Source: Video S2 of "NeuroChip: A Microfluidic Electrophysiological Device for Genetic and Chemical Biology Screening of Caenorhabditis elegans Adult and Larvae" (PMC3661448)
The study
The authors build a two-layer PDMS microfluidic chip that holds single C. elegans in a narrow trapping channel, records the electrical activity of the pharynx (electropharyngeogram) with integrated electrodes, and lets drugs be applied and washed off during recording.

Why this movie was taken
It tests fluid delivery in the version of the chip with a wide chamber along one side of the trapping channel, separated from the worm's body by a perforated partition with a row of 10 µm holes. A companion movie shows a prototype without this chamber. Single greyscale transmitted-light view of one worm in the trapping channel. Dye, standing in for a drug, is added at the drug port at a time said to be indicated in the video; dyed fluid differs in grey level from clear fluid. Strain and stage are not stated for this movie (the adult chip was designed for L4 + 1 day hermaphrodites). No scale bar or frame interval is given; many frames are duplicates.

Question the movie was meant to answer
After dye is added to the drug port, where does it go in the chip, and how quickly does it reach the space around the worm?

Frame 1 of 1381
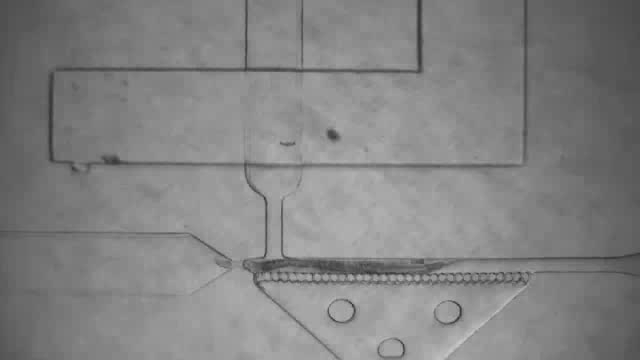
A single *C. elegans*, probably a young adult hermaphrodite, is held lengthwise in a channel little wider than its body, so it cannot swim away and its head stays in place for recording. Its pharynx, a muscular feeding pump, normally sucks in fluid and bacteria; each contraction and relaxation drives currents that escape through the mouth, and the electropharyngeogram detects these across the snug fit around the head. The tapering end toward the long open channel looks like the tail, which would put the head at the constriction leading into the funnel-shaped channel, though the pharynx is not resolved.

A drug must reach the worm before it can act, entering by swallowing or across the cuticle, which is a strong barrier to many compounds. A body that nearly fills its channel would obstruct flow past itself. The chamber alongside should bypass this, supplying fluid through the perforated partition along much of the body. Dye now tests that route, reporting delivery outside the worm rather than uptake or response.

For now the system appears to be at its pre-dye baseline: fluid in the chamber, side channel and free trapping channel has a similar grey level, with no dye front. The worm's dark contrast comes from its own tissues. One frame cannot show pumping or movement.

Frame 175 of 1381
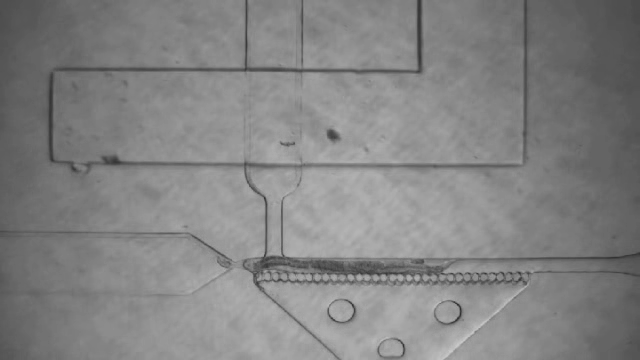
The worm is alive and working its body-wall muscles against the channel. Its tail swings away from the side-channel wall toward the partition and then flexes back, while the front of the body comes to arch against the wall at the side-channel mouth. Different regions bend in different ways while the head end stays at the constriction, which fits active muscle contraction better than fluid pushing the whole animal along. *C. elegans* normally lies on its side, so these bends are probably dorsoventral, with cholinergic motor neurons exciting muscle on one side while GABAergic neurons relax the other. Confinement reduces this to small shifts without net travel.

The bending also changes the narrow fluid gaps between cuticle and partition, which could later affect how evenly a drug reaches the body. Fluid in the chamber and around the worm has not changed in grey level, so no dye has detectably arrived, and these movements cannot be a response to it. Pharyngeal pumping remains unresolved.

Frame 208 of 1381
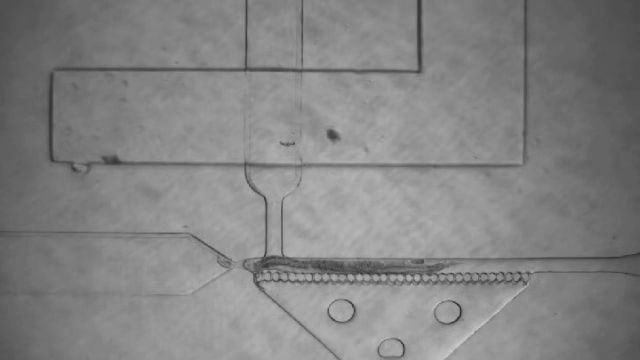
The worm remains held by the head, and the bend in its tail slowly spreads forward. The thin tip had already swung back to the side-channel wall, while the thicker region just ahead still pressed on the partition. That region now lifts off gradually through the interval, so the tail changes from a sharp kink into a shallower, more even taper. The front of the body keeps its arch at the side-channel mouth.

A deflection that starts at the tip and later involves the region ahead could be body-wall muscle contracting in sequence from the tail forward. In freely moving worms such posterior-to-anterior bends belong to backward movement (PMC5780044), but here the bend involves only the tail, and a flexible tip leading a stiffer trunk could look the same. It produces no net travel.

The fluid in the perfusion chamber, beside the cuticle and in the open trapping channel keeps its baseline grey level, so this is ordinary behaviour before delivery. Body posture says nothing about feeding, because the pharynx has its own muscle and largely separate nervous system and can pump while the body rests.

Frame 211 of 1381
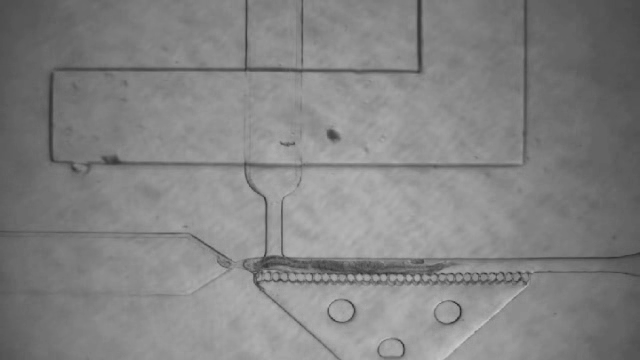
The worm does not visibly change over these few frames. It stays held at the constriction, with its front still arched at the side-channel mouth and its tail in the same shallow taper beside the partition. The tail was shifting slowly just before this, so three frames are too few to tell a held posture from a slow continuing movement, or to show whether the worm has settled into rest.

The space around the cuticle also remains at baseline for dye. A faint dimming affects solid PDMS and fluid alike, so it comes from the recording rather than from dye arriving. No front appears in the perfusion chamber, the partition or the open trapping channel. A drug following this route would therefore not yet have detectably reached the worm, and its posture cannot be read as a response.

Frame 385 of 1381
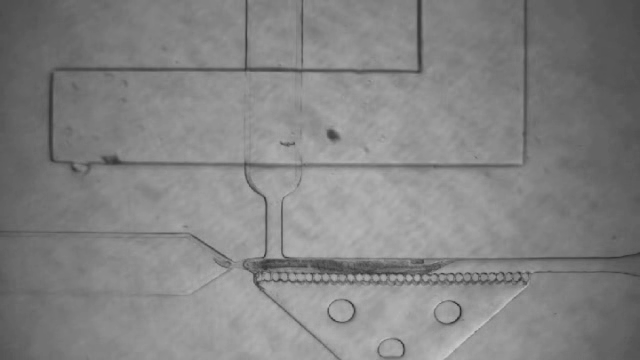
The worm breaks its quiet spell with a brief bout of bending, then holds a new posture. Its tail first curls toward the partition and then swings back to rest more steeply against the opposite wall. The front of the body loses its arch at the side-channel mouth, so the anterior trunk lies straighter. The tail reverses direction while the head end stays at the constriction, which points to body-wall muscles contracting first on one side and then the other, probably dorsal and ventral, rather than to flow dragging the animal. The front may straighten because its own muscles relax or because the posterior movement relieves compression against the walls; the frames cannot separate these.

The stillness seen earlier was therefore a pause, not lasting immobility. The perfusion chamber, side channel and open trapping channel show no dye front, so this movement is still pre-delivery behaviour. Pharyngeal pumping remains unresolved.

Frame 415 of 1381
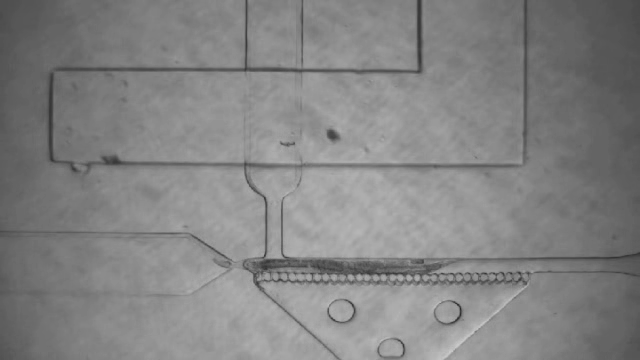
The worm keeps the posture it took after its last bout of bending: its tail still rests steeply across the channel toward the wall opposite the partition, its anterior trunk stays straighter, and its head end remains at the constriction. No bend starts or travels along the body, so the body-wall muscles are probably holding steady tone while the channel walls support the trunk. A second pause after active bending fits a worm that alternates between short bouts of movement and rest under confinement, though the interval is too brief to show how long this rest lasts.

Dye still has not detectably reached the worm. The perfusion chamber, partition holes, side channel and open trapping channel keep their baseline grey level, and the faint darkening near the edge of the field lies over solid PDMS, so it reflects illumination rather than delivery. This stillness therefore remains pre-exposure behaviour.

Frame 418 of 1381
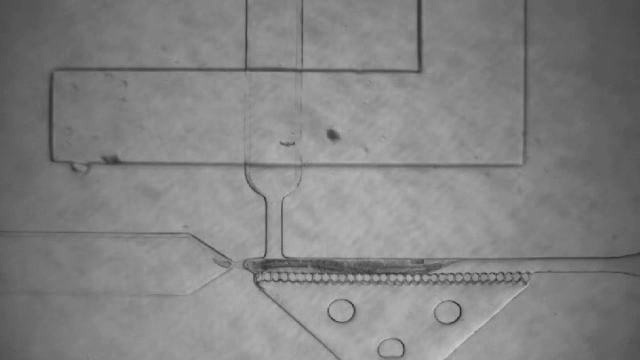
The worm does not visibly change over these few frames. It holds its posture, with the head end at the constriction and the tail resting against the wall opposite the partition, so its body-wall muscles are probably keeping a steady tone within the supporting walls. The dark part of the front trunk still bows slightly away from the partition, with a paler strip beside it. When the trunk arched earlier, this strip had its own thin outline on the partition side and arched with it, leaving clear fluid beyond. The strip is therefore probably transparent worm tissue next to the darker gut, perhaps gonad, and the front of the body lies closer to the partition than its dark contents suggest.

Dye has not detectably arrived: the perfusion chamber, partition, side channel and open trapping channel all keep their baseline grey level. The interval is too short to extend the case for lasting rest, and the worm's stillness still belongs to the pre-exposure period.

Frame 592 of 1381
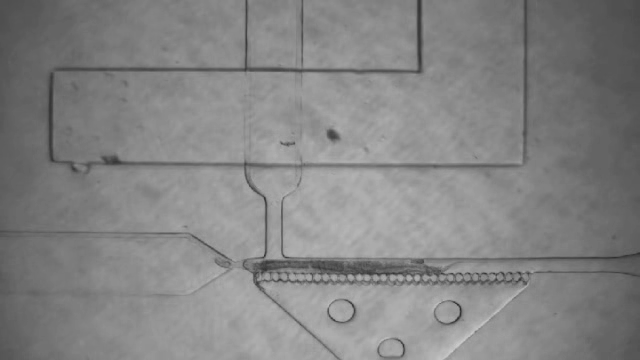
The worm ends its pause with a full tail swing. From about frame 430 the tail tip drifts away from the wall opposite the partition. Around frames 495 to 515 the tip and the thicker region just ahead of it swing toward the partition. The tip then lifts away again by about 540, while the thicker region stays pressed along the partition to the end of the interval, leaving the tail kinked. Near frame 530 the front of the trunk also shifts abruptly, by a small amount, away from the side-channel mouth. With the head end fixed, movements at both ends of the body probably come from body-wall muscle shortening on one side while the other relaxes; the quick front shift could also be built-up strain being released against the walls.

Where the cuticle lies against the partition, it may partly cover some openings and leave fluid space on its other side, so access for a drug depends on posture. No dye front has appeared in the perfusion chamber, side channel or open trapping channel, so this is still pre-delivery behaviour. Pumping remains unresolved.

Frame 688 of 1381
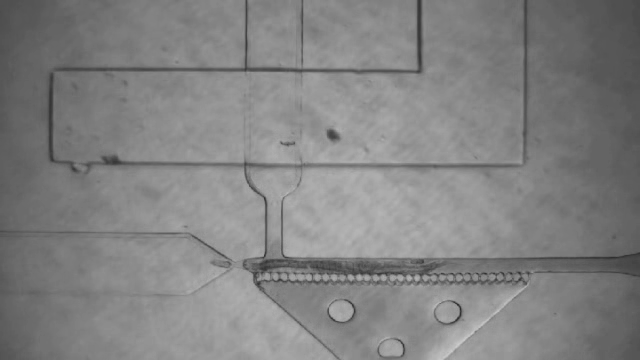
Dye now reaches the fluid around the worm by two routes at almost the same time. The caption begins at about frame 616. By about frame 646 a trace of dye is detectable in the head-side half of the perfusion chamber, in the trapping channel far beyond the tail and at the base of the side channel. Fluid in all three is about 10% darker by frame 676 and about 16 to 20% darker by 688.

Within the trapping channel, the far end darkens about ten frames before the fluid beside the tail, so this dye comes toward the worm from the tail side. The chamber darkens before the fluid beside the tail, and its tail-side corner stays clear, so its dye cannot have come through the partition from there and probably enters from the chamber's unseen end. The early dye at the side-channel base, near the worm's front, suggests that the chamber carries fluid past the tight-fitting body. The funnel beyond the head stays clear, consistent with the head sealing the constriction.

The tail starts lifting off the partition shortly before the caption, so that movement is not a response to dye. The front of the trunk begins easing toward the side-channel mouth as dye arrives; new flow pushing on the body could explain this as well as muscle could. Nothing shows whether dye is being swallowed.

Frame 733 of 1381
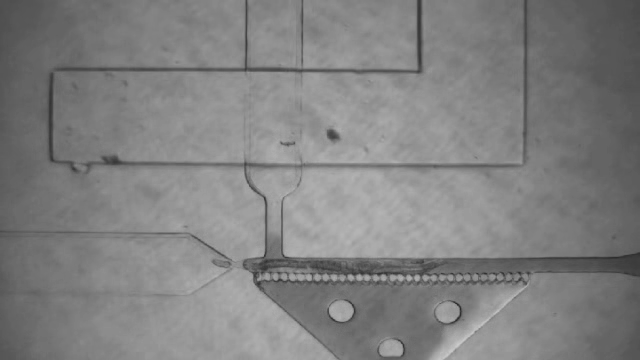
Dye now surrounds most of the worm's body, though unevenly. The trapping channel beyond the tail and the head-side and middle chamber are about 27 to 32% darker than before dye, while the chamber's tail-side corner has darkened by only about 2%. The pale wedge there lies between two dyed supplies, so it is probably poorly flushed clear fluid or a clear stream running beside the dyed one.

Dye moves only a little further up the side channel, far more slowly than it filled the chamber. Some fluid probably passes the body and leaves this way as a small outflow, with diffusion blurring its front.

The pale strip beside the worm's front hardly darkens although dye now lies around the body, which supports transparent tissue rather than freely exchanging fluid.

The worm stays held by the head. Its front continues to ease slightly toward the side-channel mouth and its rear settles a little further off the partition, movements that began earlier and show no clear reaction to the dye. Swallowing and cuticle uptake remain unresolved.

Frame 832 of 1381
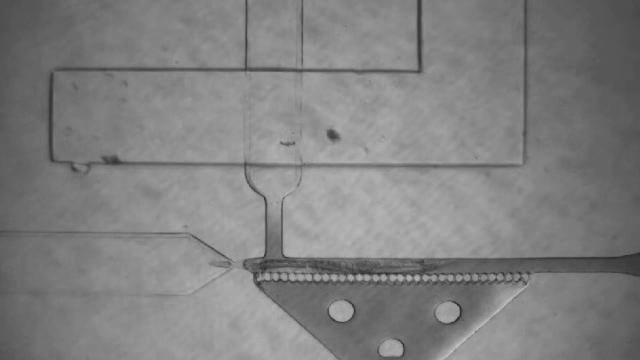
Dye now reaches nearly the full length of the worm's flank. In the perfusion chamber it spreads toward the tail-side wall, shrinking the pale wedge to a thin strip. A stable clear stream beside a dyed one should have kept its width, so the wedge was more likely clear fluid being slowly displaced or mixed away, although a shift in flow balance could also narrow it. The front in the side-channel neck advances at a roughly steady pace instead of slowing as simple diffusion would, which favours a weak outflow past the body. Delivery therefore has a rapid arrival and a slower evening out.

The worm starts another tail bout while bathed in dye. Near frame 780 its tip swings to the wall opposite the partition, and from about 800 the tail begins to sink back toward the partition, still moving at the end. Body-wall muscle probably contracts first on one side and then the other, much as before dye.

A small object just beyond the constriction becomes longer and more pointed but no darker, and the funnel around it stays clear, so it is not leaked dye. It could be the nose tip or debris caught at the opening.

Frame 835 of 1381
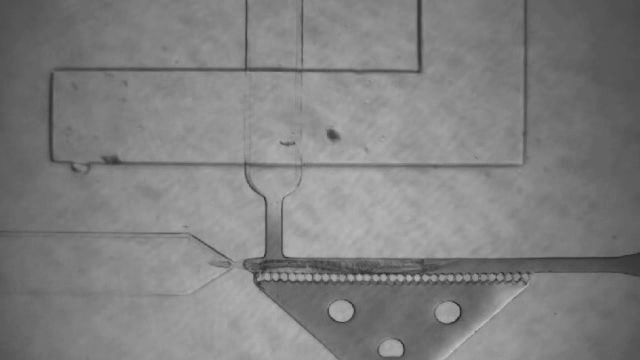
The worm and the dyed fluid around it do not visibly change over these few frames. The head end stays at the constriction, and the tail, which had been sinking slowly toward the partition, moves too little in three frames to show. The pale strip along the chamber's tail-side wall also persists, which fits the slow phase of evening out but is too brief a test of it.

The rounded elements of the partition remain pale although dye lies on both sides, just like the large posts in the chamber. They are therefore probably solid PDMS, with the openings in the narrow gaps between them. A drug would reach the flank through those gaps wherever the cuticle leaves them open. Swallowing and cuticle uptake remain unresolved.

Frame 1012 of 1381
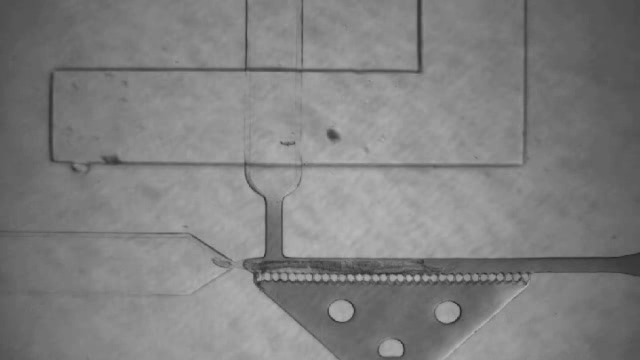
The worm completes its tail swing in dyed fluid, and its front moves too. The tail sinks onto the partition by about frame 880 and then stays there. Between about 820 and 850, overlapping the start of this interval, the front of the trunk eases away from the side-channel mouth, by less than a tenth of the channel's width. Body-wall muscle shortening on the partition-facing side would explain the tail, and muscle or released strain the front. Similar paired shifts occurred before dye, so neither need be a response to it.

Dye in the side-channel neck advances briefly faster, roughly twice as fast for about 30 frames, as the front shifts. The body may have opened its path or pushed fluid along, although one coincidence cannot show this. The chamber's tail-side pale strip shrinks to little more than a thin edge, and dye has reached the start of the side channel's wide part. Most of the flank now lies beside fairly even dye.

The small object beyond the constriction changes from straight and pointed to shorter and tilted near frame 890, yet stays in place. That could fit a moving nose tip, though tethered debris remains possible. Swallowing is still unresolved.

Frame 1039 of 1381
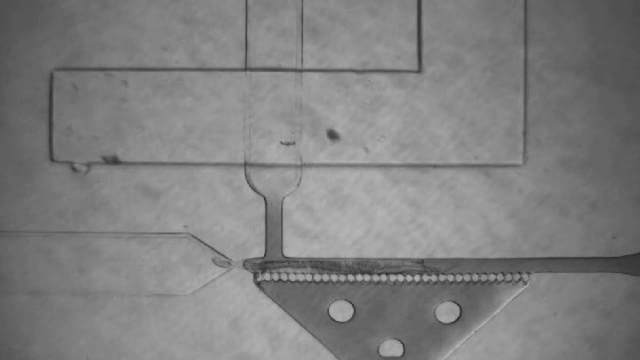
The worm's long-held tail posture starts to change. The thin tip begins lifting away from the partition in the later part of this interval, by roughly a fifth of the channel's width, while the thicker region just ahead and the rest of the trunk barely move. Body-wall muscle near the tip probably starts contracting on the side away from the partition, although release of a passive bend could contribute. The tip moving first is also how earlier tail bends began before dye, so nothing here suggests that the dyed fluid excites or paralyses the animal.

The fluid around the flank looks nearly steady, so exposure at the body is close to even. In the side channel, however, dye still creeps outward: the end of the neck and the wide part darken by about a further 1 to 2%. The small object beyond the constriction stays still, which adds no support for a moving nose tip. Pumping and swallowing remain unresolved.

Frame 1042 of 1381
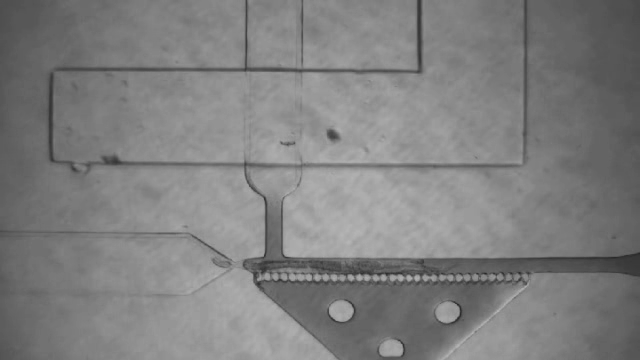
The worm does not visibly change over these three frames. The thicker part of its tail stays against the partition with the tip slightly raised, its trunk keeps its position, and its head end remains at the constriction. The tip was lifting just before this, so the movement may be continuing too slowly to see. So short an interval says nothing about whether the dyed fluid alters its behaviour.

The fluid bathing the flank is also steady: the trapping channel beyond the tail remains evenly dyed, and the side-channel neck still fades away from the body. The only grey-level differences extend over solid PDMS, so they come from the recording rather than delivery.

Part of the thin bright line on the chamber's tail-side wall may be light refracted at the wall, but the soft pale band beside it still fits less-dyed fluid in that corner. A drug would therefore already surround most of the accessible cuticle, with only that corner lagging. Swallowing remains unresolved.

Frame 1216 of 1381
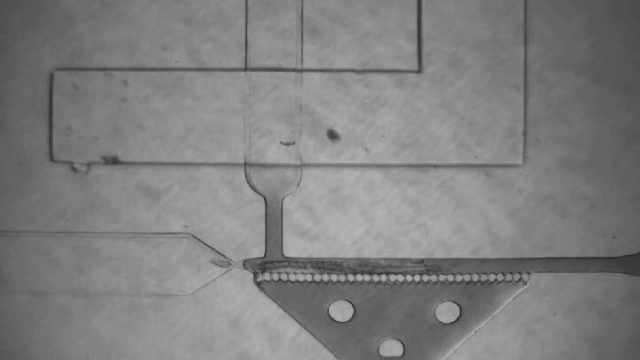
The worm is still moving in the dyed fluid: its tail flexes away from the partition and then eases back to lie close along it, while the front of the trunk and head end keep their places. The tip leads both movements. It rises to about frame 1090 with the thicker region following up to about 1150, and it begins sinking from about 1100, well before the thicker region drops near 1200. Bends therefore seem to pass a short way forward from the tip, as in earlier bouts. In free worms, tail-to-head bends go with backward movement (PMC5780044), so this may be a confined fragment of that pattern, although a flexible tip and passive recoil could also produce the delay. Prolonged contact with the dye has not immobilised the animal.

The fluid beside the body is nearly evenly dyed, and the side-channel neck becomes darker toward its wide end, where the fluid is now about 12% darker than before dye. Dye is still moving away from the worm there, probably by slow flow with diffusion, although exposure along the flank has largely levelled off. The object beyond the constriction again looks more pointed, which fits a moving nose tip or tethered debris equally well. Swallowing remains unresolved.

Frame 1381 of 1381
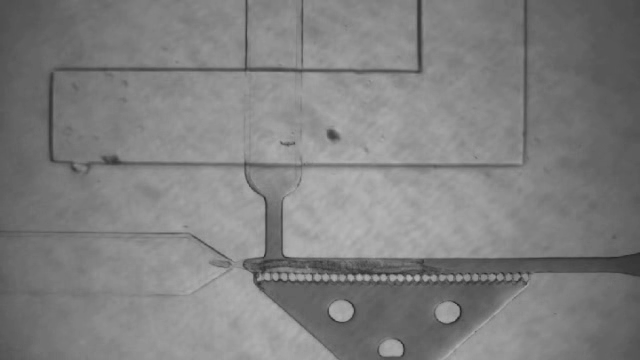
The worm ends the movie still adjusting its posture while bathed in dye. Its tail finishes settling along the partition by about frame 1250 and then holds. From about 1220 onward the front of the trunk eases slowly back toward the side-channel mouth, by nearly a tenth of the channel's width. Body-wall muscles probably make these small shifts, although passive recoil could contribute. They resemble the pre-dye bends, so nothing here shows a response to the dye.

Fluid along the flank is almost evenly dyed, and even the chamber's tail-side edge has nearly caught up, so exposure there is near its plateau, while the side channel's wide part is still slowly darkening. Across the movie, dye became detectable beside the worm about 30 frames after the caption began, was obvious by about 60, and took several hundred more to even out. The funnel remains clear, so the constriction seal holds. If the mouth opens into that funnel, a drug would have to act mainly through the cuticle or other openings rather than by swallowing; neither is resolved here.

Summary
A single worm, probably a young adult *C. elegans*, is held lengthwise with what is probably its head at the constriction. The snug fit there should keep the pharynx's electrical signal from leaking away, while the perforated partition opens one flank to fluid. Before dye (frames 1 to about 640), body-wall muscles probably produce brief, local bends, mostly near the tail and sometimes in the front of the trunk, separated by pauses. Examples are tail swings near frames 40 to 70, 215 to 280 and 495 to 540, and a front arch from about 105 to 340, with no net travel.

The "Dye in" caption begins at about frame 616. Dye becomes detectable near 646 in the head-side half of the chamber, the trapping channel beyond the tail and the side-channel base, and these are about 10% darker by 676. Exposure along the flank evens out more slowly and is nearly uniform by about 1012. Dye creeps up the side channel until the end. The worm keeps making similar small movements in dye (about 780 to 880, 1025 to 1250, and later), so nothing indicates a response. Pumping, swallowing and uptake are never resolved.

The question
The movie largely answers this in frames. Dye arrives by two routes almost together: along the trapping channel from the tail side, and through the chamber, probably from its unseen end, because the chamber darkens before the fluid beside the tail while its tail-side corner stays clear. A trace reaches the worm about 30 frames after the caption begins, and it is obvious by about 60. By 733 most fluid beside the worm has reached about four-fifths of its final darkening. The chamber's tail-side corner lags, with only about 60% by 832, and nearly catches up by 1381. Dye leaves slowly by the side channel, and the funnel beyond the constriction stays clear.

In the companion movie of the prototype without the chamber, dye also fills the trapping channel beyond the tail soon after its caption, but the side-channel base at the worm's front is only about 2% darker some 550 frames later. Here the same point darkens with the trapping channel, within a few frames. This supports the chamber carrying fluid past the tight-fitting body, although each movie shows one worm and the port arrangement also differs. Without a frame interval, the counts cannot become seconds.

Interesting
First, the seal may separate the mouth from the drug. The funnel stays clear while the trunk is bathed, so if the mouth opens there, a drug would have to enter mainly through the cuticle. I am unsure, because the mouth is not visible. In a different recording chip, serotonin drove similar pumping in worms held head-first and tail-first, so a small molecule may slip past the head or cross the cuticle (PMC6287544). Fluorescent dextran with high-magnification imaging of the pharynx and gut would show swallowing.

Second, a small object beyond the constriction bends and changes length in place, before dye and after it. It never darkens with dye, so it is not a leak, and no such object is seen in the prototype movie, so it is not an obvious part of the chip. It could be the nose tip or tethered debris; its movements do not clearly match the body's, and I have low confidence in either. Sharper imaging with a pharyngeal muscle reporter, alongside the electropharyngeogram, would distinguish them.

Third, tail bends often begin at the tip and involve the region ahead some 15 to 45 frames later. In free worms tail-to-head bends accompany backward movement (PMC5780044), so a worm held by the head may be making fragments of reversal. That is a guess, since a flexible tip could lead passively. Calcium imaging of posterior body-wall muscle and A-type motor neurons in channels of different widths would test it, and would show whether posture alters local drug access.

